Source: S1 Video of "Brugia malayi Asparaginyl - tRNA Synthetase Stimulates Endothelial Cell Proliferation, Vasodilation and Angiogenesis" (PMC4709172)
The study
The authors make a recombinant protein, the asparaginyl-tRNA synthetase of the parasitic worm Brugia malayi (rBmAsnRS), and test whether it affects endothelial cells in culture and blood vessels of chick embryos, alongside the growth factor VEGF.

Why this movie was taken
It is the control recording of the vessel-width assay; two companion movies show rBmAsnRS and VEGF, each at 10 ng/ml. The shell of a fifth-day chicken egg was cut open to expose the vascular bed (area vasculosa), and a paper disc soaked in the test solution was placed directly on the vessels. The control solution is given as 1X PBS. The methods describe no fluorescent marker or stain for this assay. Single panel, with no label, clock or scale bar in the frames seen. The paper describes recording the same field from 0 to 20 min and measuring the width of a fixed portion of vessel at 0, 5, 10, 15 and 20 min; the frame interval and scale are not given, and playback may not be real time.

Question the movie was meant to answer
Does the width of the blood vessels change, or not, over the recording with the control disc?

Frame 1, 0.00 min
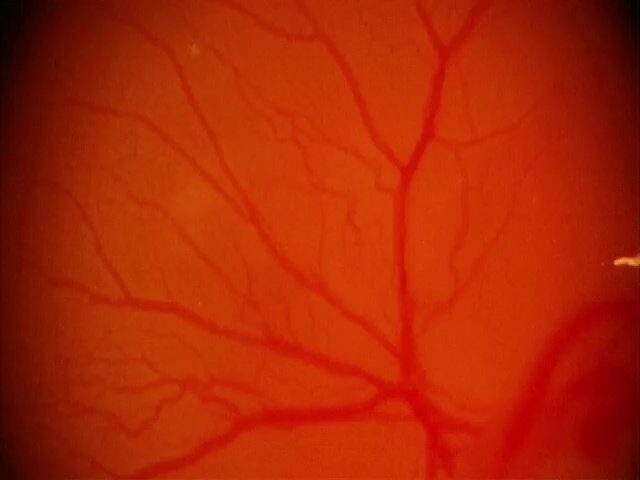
This is the yolk-sac circulation of a living five-day chick embryo, the vascular bed that carries yolk nutrients and oxygen to the embryo while the heart drives blood through it. Its vessels are endothelial tubes, with supporting mural cells probably still sparse and immature around the larger ones. No stain is described, so the contrast comes from haemoglobin in the red cells; what can be measured is the width of the blood column, with the wall itself unseen.

That width reflects blood pressure and filling, wall stiffness and any active tone. In other systems, VEGF can widen vessels by making endothelium release nitric oxide. PBS supplies no such signal, so this control tests whether opening the egg, applying a disc, cooling or drying changes width on its own.

At the start the bed is well filled and intact: fine branches join progressively wider trunks that converge near a thick, curved, out-of-focus vessel or embryonic structure beside a dark, blood-rich mass, possibly the embryo's heart region. I see no obvious bleeding or collapsed segments. A single frame cannot show flow direction, so arteries and veins cannot be assigned, and the disc is not clearly identifiable. These widths are the baseline.

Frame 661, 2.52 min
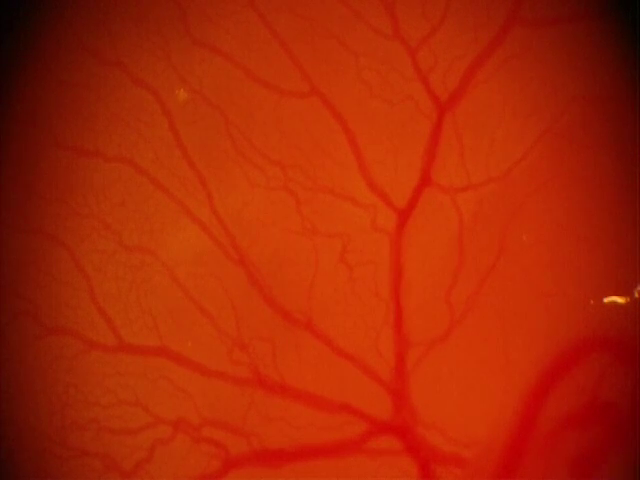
The vascular bed shows no clear widening or narrowing over this interval, as expected from a control disc that supplies no vasodilator. The main trunk keeps its average blood-column width within about 3%, and side branches keep their relative calibres. That argues against abrupt dilation, spasm or loss of filling soon after the egg was opened, though a subtle change could escape notice.

The bed is displaced in two sudden steps, one within the first two seconds by the label and one at about 0.5 min. Vessels, surface specks and the thick curved vessel all move together by nearly the same amount, while the dark field edges stay put, so the egg was probably moved or it slipped under the lens. The curved vessel's new position is therefore not evidence of constriction.

Between and after the steps a slower deformation continues. The upper forks creep most and the convergence hardly moves, which shortens the spacing between the two forks along the main trunk by about 6%. The flexible membrane is probably tilting or settling over the fluid yolk; muscular vessel shortening is a less likely cause. Fine peripheral branches look crisper from the first step onward, better explained by focus than by new vessels or recruitment. Widths should be followed at the same branch point, not a fixed place in the field.

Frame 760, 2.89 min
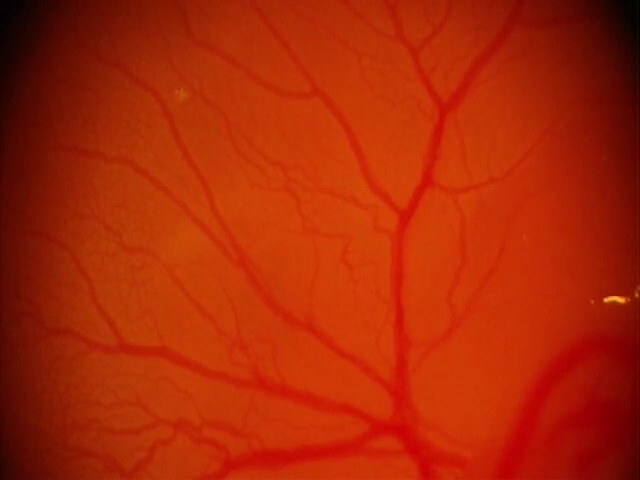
The yolk-sac vessels hold their calibre: the main trunk, its two upper forks and the side branch toward the embryo keep the same blood-column widths within what I can resolve. The trunks and fine branches stay filled, with no sign of spasm, collapse or bleeding; driving pressure and wall tension may be steady, but neither they nor flow can be seen. This extends the control's stability only slightly, since the interval is short and the labelled times may not match the assay's 0–20 min.

The two forks move slightly together toward the embryo side, while the convergence moves less and the surface specks stay still, so the membrane is still creeping over the yolk. Small differences in edge sharpness are within frame-to-frame variation. Shading in the dark mass beside the thick curved vessel also varies a little. If this is the heart, beating could contribute, but a day-5 chick heart normally beats several times per second when warm, far faster than these frames sample. They therefore cannot reveal its rate or rule out small pulsatile width changes.

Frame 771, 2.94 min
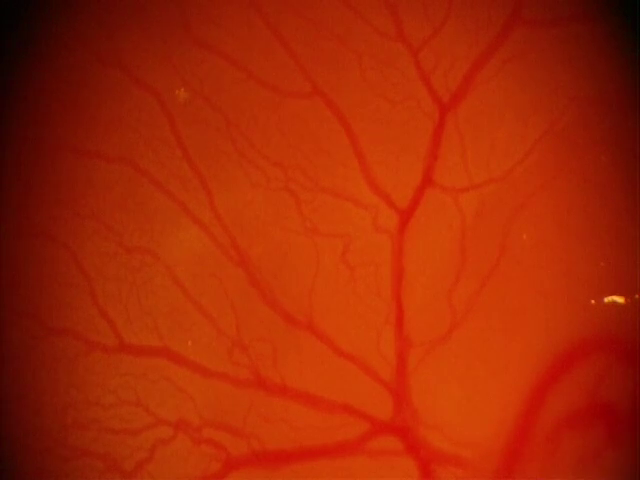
The yolk-sac vessels show no clear change in calibre: the main trunk, its forks and the long tributaries keep their blood-column widths and branch positions. This adds only a few seconds by the label to the control's stability, too little to test a slow drift in tone or pressure or to show whether the membrane's creep has stopped.

The outermost ends of several branches, and the fine capillary-like mesh between them, become harder to see on the side away from the embryo. Emptying of these small vessels is unlikely, because the tissue around them loses about a quarter of its brightness while the tissue on the embryo side brightens and the larger vessels stay filled; the light has probably shifted toward the embryo side.

The same shift could explain why the blood-rich mass inside the thick curved vessel now shows a more distinct arched band. If this is the heart, a different beat phase could contribute, but these frames cannot separate the two.

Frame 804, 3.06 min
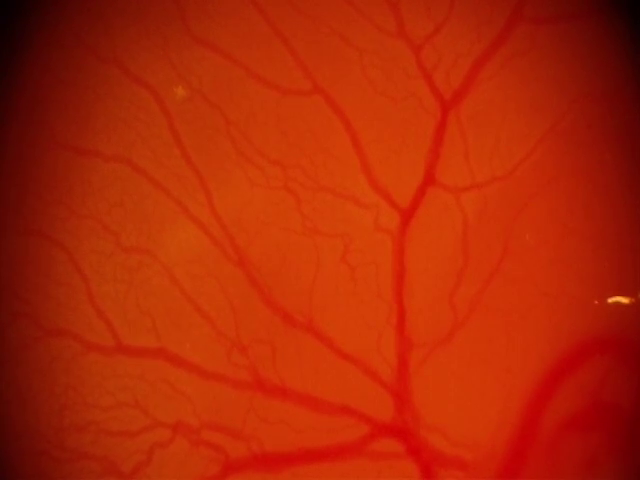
The yolk-sac vessels still hold their calibre: the main trunk, its forks and the long tributaries show no dilation, spasm or loss of filling, so the control bed remains stable over these few extra seconds.

The outer branch ends and the fine mesh between them become visible again, together with the surrounding tissue and within seconds by the label. This supports the earlier reading that these small vessels stayed filled while the light shifted; neither emptying nor new recruitment of capillaries is needed. Meanwhile the arched band inside the thick curved vessel blurs into a broader blood-rich area, which stays slightly brighter than before the light shift. Light or focus probably explains much of this, though movement of the embryo or its heart remains possible.

Branch points, surface marks and the embryo-side structures spread apart by about 1% in all directions. Because this coincides with the light change, adjustment of lamp, focus or egg is the likeliest cause, though the membrane could have risen a little toward the lens. Any matching tiny gain in vessel width would be magnification, not vasodilation.

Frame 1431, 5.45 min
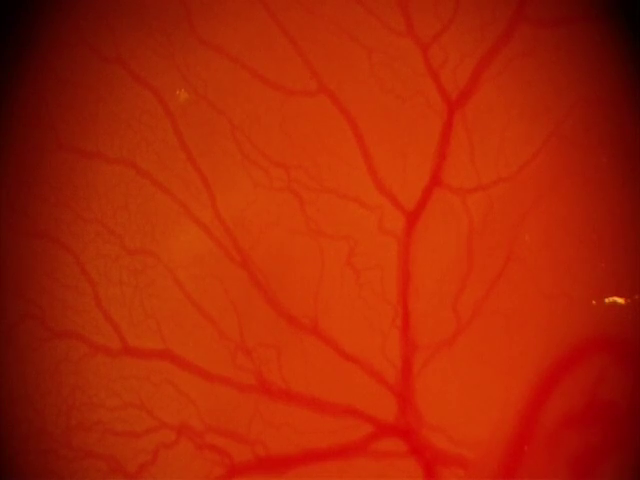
The yolk-sac vessels still keep their calibre: the main trunk, both forks and the long tributaries show no clear widening or narrowing, and the fine branches stay filled. If the labels match assay time, the control has just passed its first measurement point, with no obvious effect of exposure on blood-column width.

The blood-rich mass inside the thick curved vessel now darkens and clears rhythmically. Its shading alternates over about five to eight sampled frames in a looped patch, while the curved vessel and the bed beside it do not. This is most simply the embryo's heart filling and emptying, so the circulation is probably being driven; sampling is too coarse for the true rate. The other recordings of this assay also show a heart in such a place, and in the clearest one it changes shape inside a similar arch.

The vessels also shift position. The branches creep steadily toward the embryo side, least near their convergence, while the thick curved vessel and tiny surface specks barely move. The vascular sheet is probably sliding or tilting over the yolk beneath a more stationary surface layer, perhaps the vitelline membrane; slow yolk movement or drying could drive this.

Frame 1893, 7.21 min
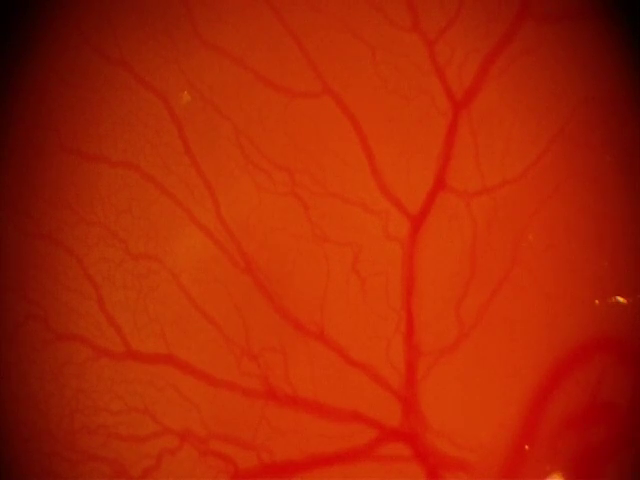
The yolk-sac vessels still hold their calibre. The main trunk, its forks and the long tributaries carry blood columns as wide as before, and the fine side branches stay filled. The control bed therefore shows no obvious response a couple of minutes past the nominal 5-min point, although a change of a few per cent would not be visible.

The vascular bed keeps creeping toward the embryo side. The convergence now moves as far as the lower fork, so much of the sheet slides together, but the uppermost fork lags and the spacing between the two forks lengthens by about 4%. The sheet is thus being gently stretched there as well as moved. The surface specks move too, but less than most of the vessels around them, so a partly independent surface layer remains possible.

The thick curved vessel hardly moves, so the gap between it and the bed narrows slightly; it probably lies at another depth or belongs to the embryo itself. Slow yolk flow or slight drying could drive the slide. New glints over this vessel probably mean that the wet surface has changed slope, and they are not evidence of bleeding.

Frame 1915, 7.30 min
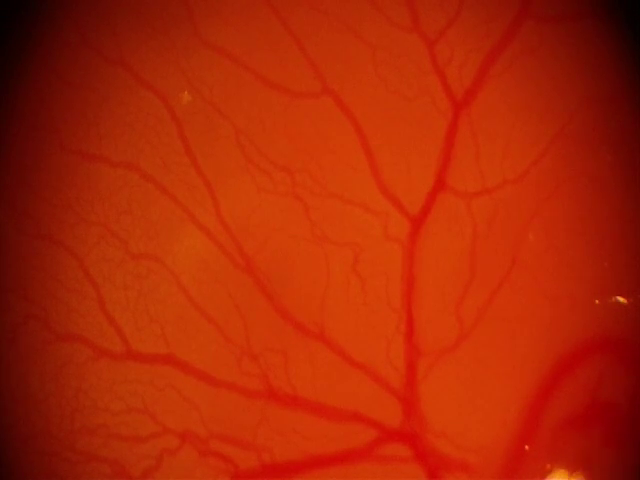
The yolk-sac vessels show no visible response over these few seconds by the label. The main trunk, its forks and the tributaries keep their blood-column widths, and the thin, winding side branches beside the trunk remain filled, so the control still gives no sign of altered filling. The interval is too short to test a slow drift in calibre.

The branch points also stay almost exactly in place, so the slide of the membrane toward the embryo is either paused or too slow to detect here. Only the wet surface over the thick curved vessel keeps changing, with its glint broadening while the vessel's outline stays put. Local drying, fluid movement or a small lift by the embryo beneath could each tilt that surface. The blood-rich mass inside the curve looks smoother; a different phase of the heart's beat could explain it, but two sampled moments cannot show a rhythm.

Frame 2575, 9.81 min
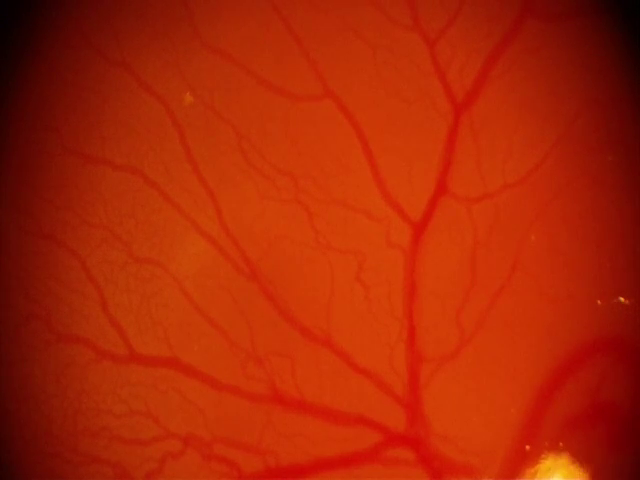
The yolk-sac vessels keep their calibre as the control nears its nominal 10-min point. The main trunk, its forks and the long tributaries carry blood columns about as wide as before, and the thin winding branches stay filled, with no sign that exposure is causing progressive spasm or dilation. A change of a few per cent would still need measuring.

The slide toward the embryo side continues, mostly before about 8.6 min, so the stillness at 7.30 min reflected the short interval. The convergence moves about as far as the lower fork while the thick curved vessel stays almost fixed. The main trunk shortens by only about 1% and the spacing between the forks lengthens, which fits a membrane gliding and stretching over yolk better than vessels shortening.

The glint over the curved vessel expands until about 8.8 min, then shrinks to roughly a third of that size. A fainter second patch shows on the other side of the vessel at about 8.6 min and mostly fades again. The wet surface there probably bulged or tilted and partly relaxed, through fluid movement or the embryo shifting beneath; it is no evidence of a vascular response.

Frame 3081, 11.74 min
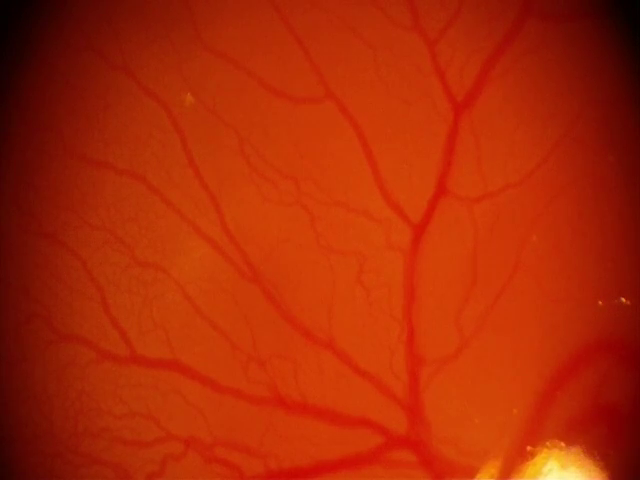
The yolk-sac vessels pass the nominal 10-min point with no clear change in calibre. The main trunk, both forks and the long tributaries still carry blood columns of about the same width, and the winding side branches stay filled, within the few per cent I cannot resolve and without an added vasodilator. The convergence and forks move only slightly toward the embryo side, so the slide has slowed there, while the outer bed creeps somewhat farther.

The wet surface over the embryo-side structures changes most. Its glint grows again to about 10.3 min, shrinks briefly at about 10.9 min, then enlarges past its earlier peak at times. The second patch across the thick curved vessel returns, now brighter. That vessel stays dark between the patches and keeps its outline, so it may form a ridge shaping the membrane or fluid film as it bulges, dries or is lifted by the embryo. Scattered light lowers contrast near the convergence, making apparent narrowing there unreliable.

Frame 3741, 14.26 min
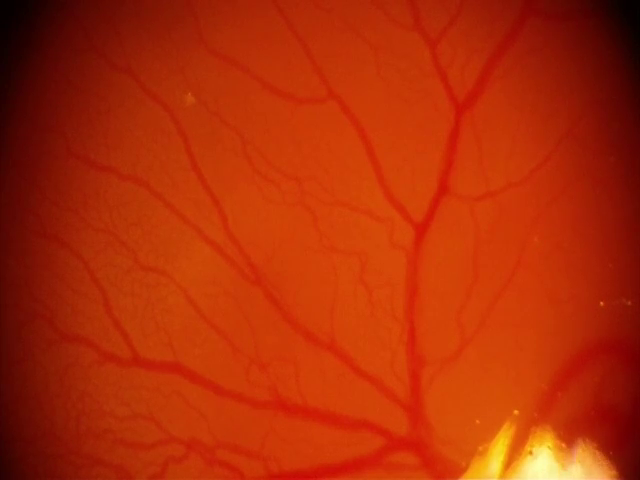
The yolk-sac vessels show no clear calibre change as the control approaches its nominal 15-min point. The main trunk, both forks and the long tributaries carry blood columns about as wide as before, and the winding side branches remain filled, so there is still no sign that exposure alone causes progressive dilation, spasm or loss of filling. The bed creeps only slightly farther toward the embryo side, continuing the slower slide.

The wet surface over the embryo-side structures keeps changing shape. Its larger glint divides into two lobes by about 12.6 min, while the smaller patch lengthens into a streak up to about 13 min; both then spread more slowly. A drying, wrinkling membrane or a shifting fluid film could produce these separate reflecting slopes, and lift from the embryo is also possible. The lower part of the thick curved vessel fades beside this glare while its upper arch keeps its outline, so the fading is not evidence of emptying or constriction.

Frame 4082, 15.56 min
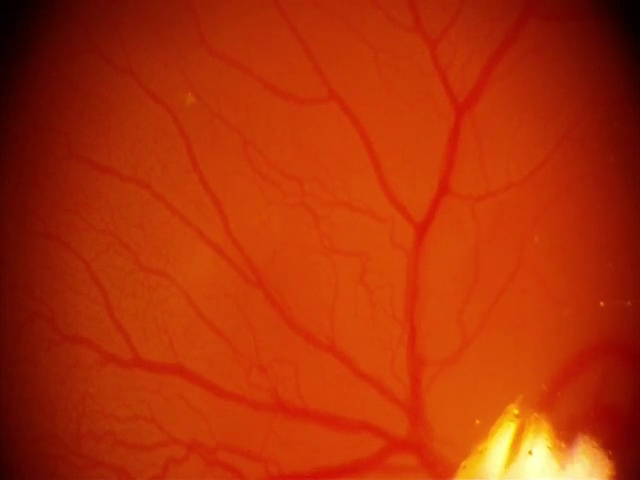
The yolk-sac vessels pass the nominal 15-min point without a visible response. The main trunk, its two forks and the long tributaries keep their blood-column widths, and the winding side branches stay filled, so the control still shows no progressive loss of filling or change in width beyond the few per cent I cannot resolve. The branch points barely move, so the slide toward the embryo has nearly stopped, making like-for-like width comparison easier here.

The wet surface over the embryo-side structures does not simply keep spreading. Its glare grows, shrinks by nearly half at about 14.9 min, then grows past its earlier extent and covers more of the curved vessel's lower limb, while nearby specks stay in place. Such reversible tilting fits drying alone poorly. Chick embryos of about this age can move, and their amnion can begin contracting, so rocking from below is possible, as are fluid or light shifts. The curved vessel's upper arch keeps its outline.

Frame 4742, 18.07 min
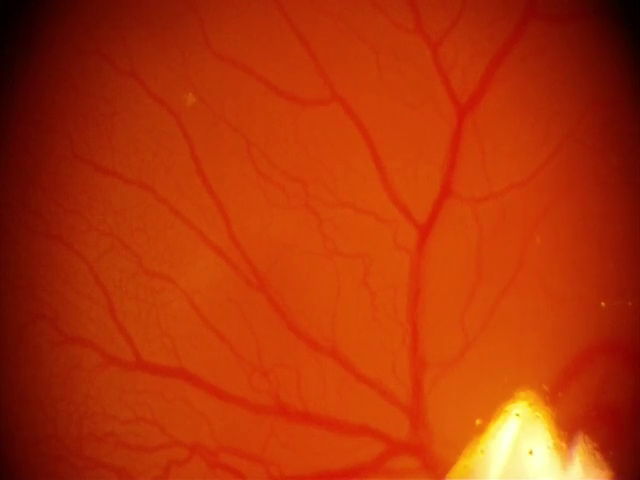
The yolk-sac vessels still show no visible response with about two labelled minutes left. The main trunk, its two forks and the long tributaries carry blood columns about as wide as before, and the winding side branches stay filled. Without added VEGF or worm protein the bed therefore keeps its filling and width, within the few per cent I cannot resolve; pressure and flow themselves remain unseen. The branch points creep slightly farther toward the embryo side, so the slide had not quite ended at 15.56 min.

Over the embryo-side structures, two lobes of the main glare merge by about 17.7 min and spread toward the convergence, while specks on the surface barely move. The membrane or fluid film is probably changing slope locally rather than flowing across. The smaller patch beside it repeatedly shrinks and enlarges, which keeps rocking by the embryo or amnion possible, but the sampling is too coarse to show a rhythm. The curved vessel's upper arch keeps its outline, while glare makes widths beside the convergence unreliable.

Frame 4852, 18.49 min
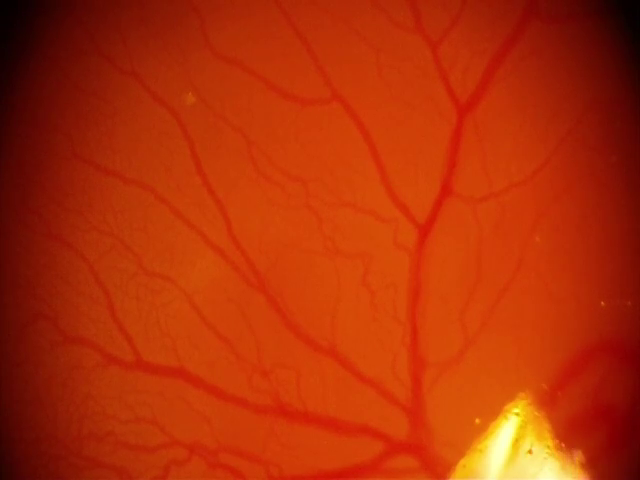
The yolk-sac vessels remain steady: the main trunk, both forks and the long tributaries keep their blood-column widths, the winding side branches stay filled, and the branch points hardly move. This short interval adds little to the control's stability, but it shows no late dilation, spasm or loss of filling before the nominal 20-min point.

The wet surface over the embryo-side structures partly relaxes. Its main glare dims and draws back along the side facing the thick curved vessel, and the smaller patch shrinks to a remnant, mostly after about 18.2 min. Nearby specks stay in place, so the membrane or fluid film is probably changing slope again, by rocking from below or fluid redistribution; simple progressive drying fits this reversal poorly.

The blood-rich area beside the curved vessel's lower limb is exposed again and still dark, which supports the earlier reading that glare had hidden blood there and that the area had not emptied.

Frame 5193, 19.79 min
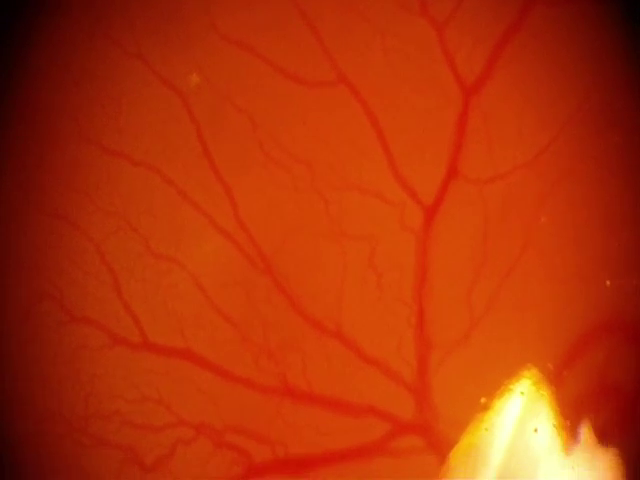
The yolk-sac vessels reach the nominal 20-min point with no clear change in calibre. The main trunk, both forks and the long tributaries still carry blood columns about as wide as before, and the winding side branches stay filled. The control therefore shows no obvious dilation, constriction or collapse from exposure alone. Compared with the start, the trunk just below the lower fork looks about a tenth broader but also paler, while the vessel just above that fork is slightly slimmer; tilt or local blur explains such opposite drifts better than a change in tone.

The bed creeps only very slightly until just before 19.79 min, then shifts abruptly. Branch points, surface specks and the thick curved vessel move nearly together, unlike the earlier slow slide past that vessel, while the dark field edges stay put, so the egg was probably nudged. More of a broad trunk entering the convergence comes into view; it is not newly filled. Fine peripheral vessels blur, better explained by focus or motion than by emptying.

Glare over the embryo-side structures regrows after its low point at about 18.7 min and ends slightly beyond the common shift, so the surface slope also changed.

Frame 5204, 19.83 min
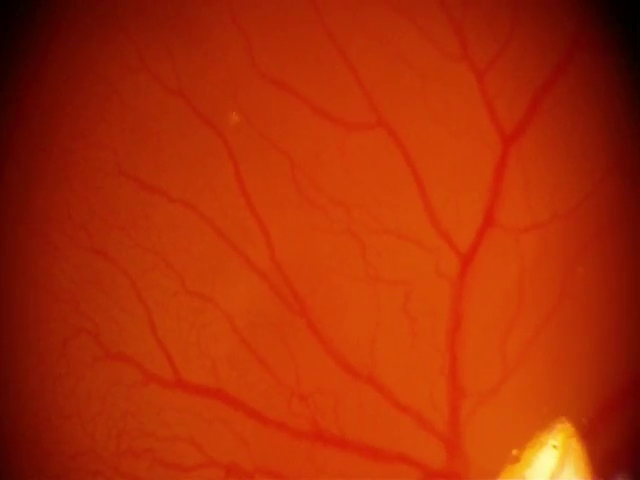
The yolk-sac vessels end this interval as filled as before: the main trunk, its forks and the long tributaries keep their blood-column widths within what I can resolve. Across the nominal 20 min, the control therefore gives no visible dilation or constriction, though subtle changes still need measuring.

The abrupt displacement now reverses along the trunk's direction and carries the bed sideways toward the embryo side. Branch points, surface specks and glare move nearly together with a slight common rotation while vessel spacing is preserved, and the dark field edges largely stay in place. Handling that turned or moved the egg under the lens is the likeliest cause; vessel contraction or the earlier membrane slide would not turn everything together.

Some of the fine outer mesh can be made out again, though the whole bed is still softer than before the egg was disturbed, which supports blur over emptying at 19.79 min. The trunks beyond the convergence and much of the curved vessel leave view through this shift, so their disappearance says nothing about blood filling.

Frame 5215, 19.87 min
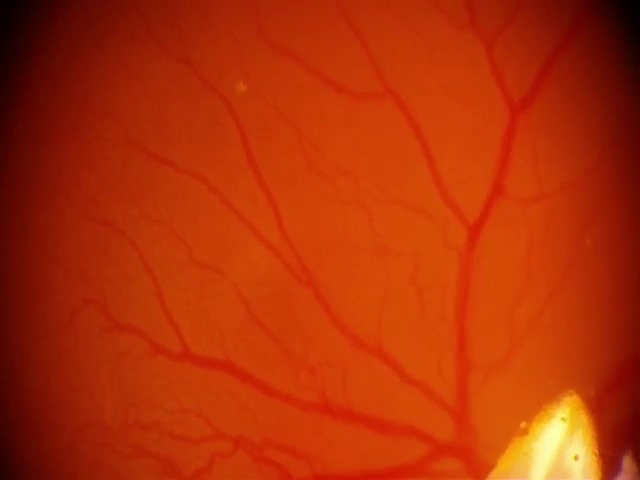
The yolk-sac vessels stay filled at the same calibre within what I can resolve, so the control ends its nominal 20 min with no visible vascular response. The main trunk keeps its width and the spacing between its forks. The convergence and the broad trunks joining it return to view full of blood, direct support for the earlier reading that they had only left the field.

The bed, surface specks and glare move together, partly reversing the previous shift, with almost no rotation this time: the bed returns along the trunk's direction but keeps its sideways displacement. Such a rapid, nearly rigid reversal fits the egg or view being repositioned better than embryo movement or vessel contraction.

The fine outer mesh fades again and the bed as a whole is still soft, while the larger vessels feeding or draining it stay filled, so focus or motion blur is likelier than capillary emptying.

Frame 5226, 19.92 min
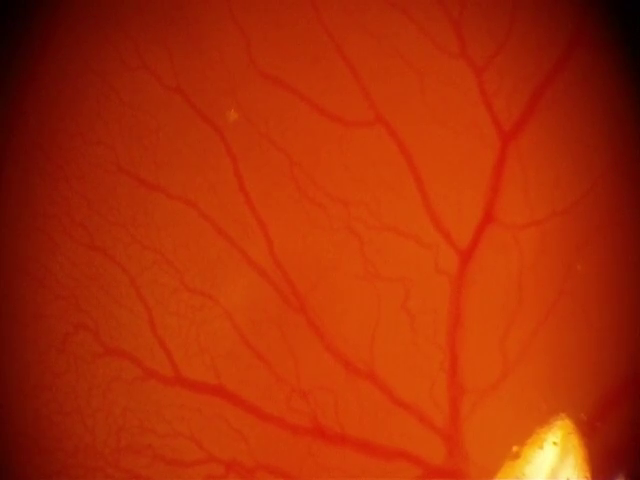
The yolk-sac vessels stay filled and show no constriction or dilation that I can separate from focus. The main trunk looks very slightly slimmer than at 19.87 min, but its edges sharpen at the same moment, so less blur is a likelier cause than a rise in tone. At this final time point, focus alone could bias a width measurement by more than a subtle response would.

The winding side branches and outer capillary-like mesh turn crisp together across the bed. Flow could hardly recruit them all in about a second by the label, so blood was already inside and had only been blurred.

The bed, specks and glare shift together again, now reversing the previous move, mostly early and then slowing. Handling of the egg or lens still fits best. Branch spacing shrinks by perhaps 1–2% along the trunk, probably from tilt or refocusing, and the trunks beyond the convergence leave view without emptying.

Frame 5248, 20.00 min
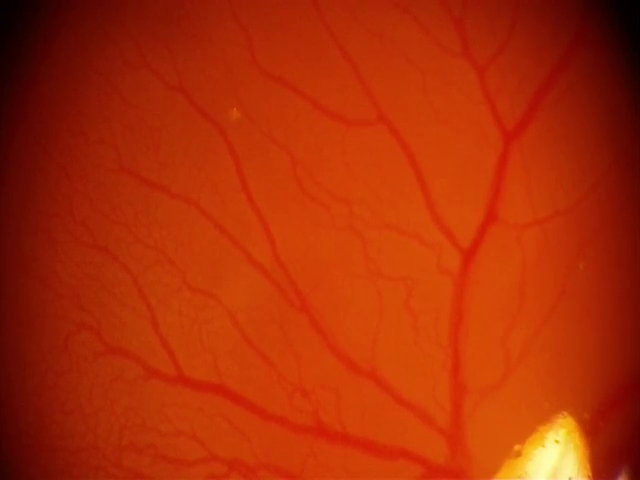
The yolk-sac vessels end the recording filled and with no clear change in calibre: the main trunk, its forks and the long tributaries keep their blood-column widths, and the winding side branches and outer mesh still hold blood. The bed stays put until about 19.96 min, then moves slightly together with the surface specks and glare, so this is probably a last small adjustment of the egg or view. The fine branches look a little clearer as it moves, within the range of focus changes already seen.

Over the labelled 20 min, this control shows no obvious dilation, spasm or collapse. Before the egg was disturbed, the main trunk's average width had stayed within about 3%, with local drifts of up to about a tenth in opposite directions, so exposure alone does not widen or narrow the bed as a whole. Unchanged width fits steady pressure and tone, but opposing changes could cancel and flow was never visible. Nor can this movie show that the bed could respond; the VEGF companion must test that, with widths matched at the same branch points and focus.

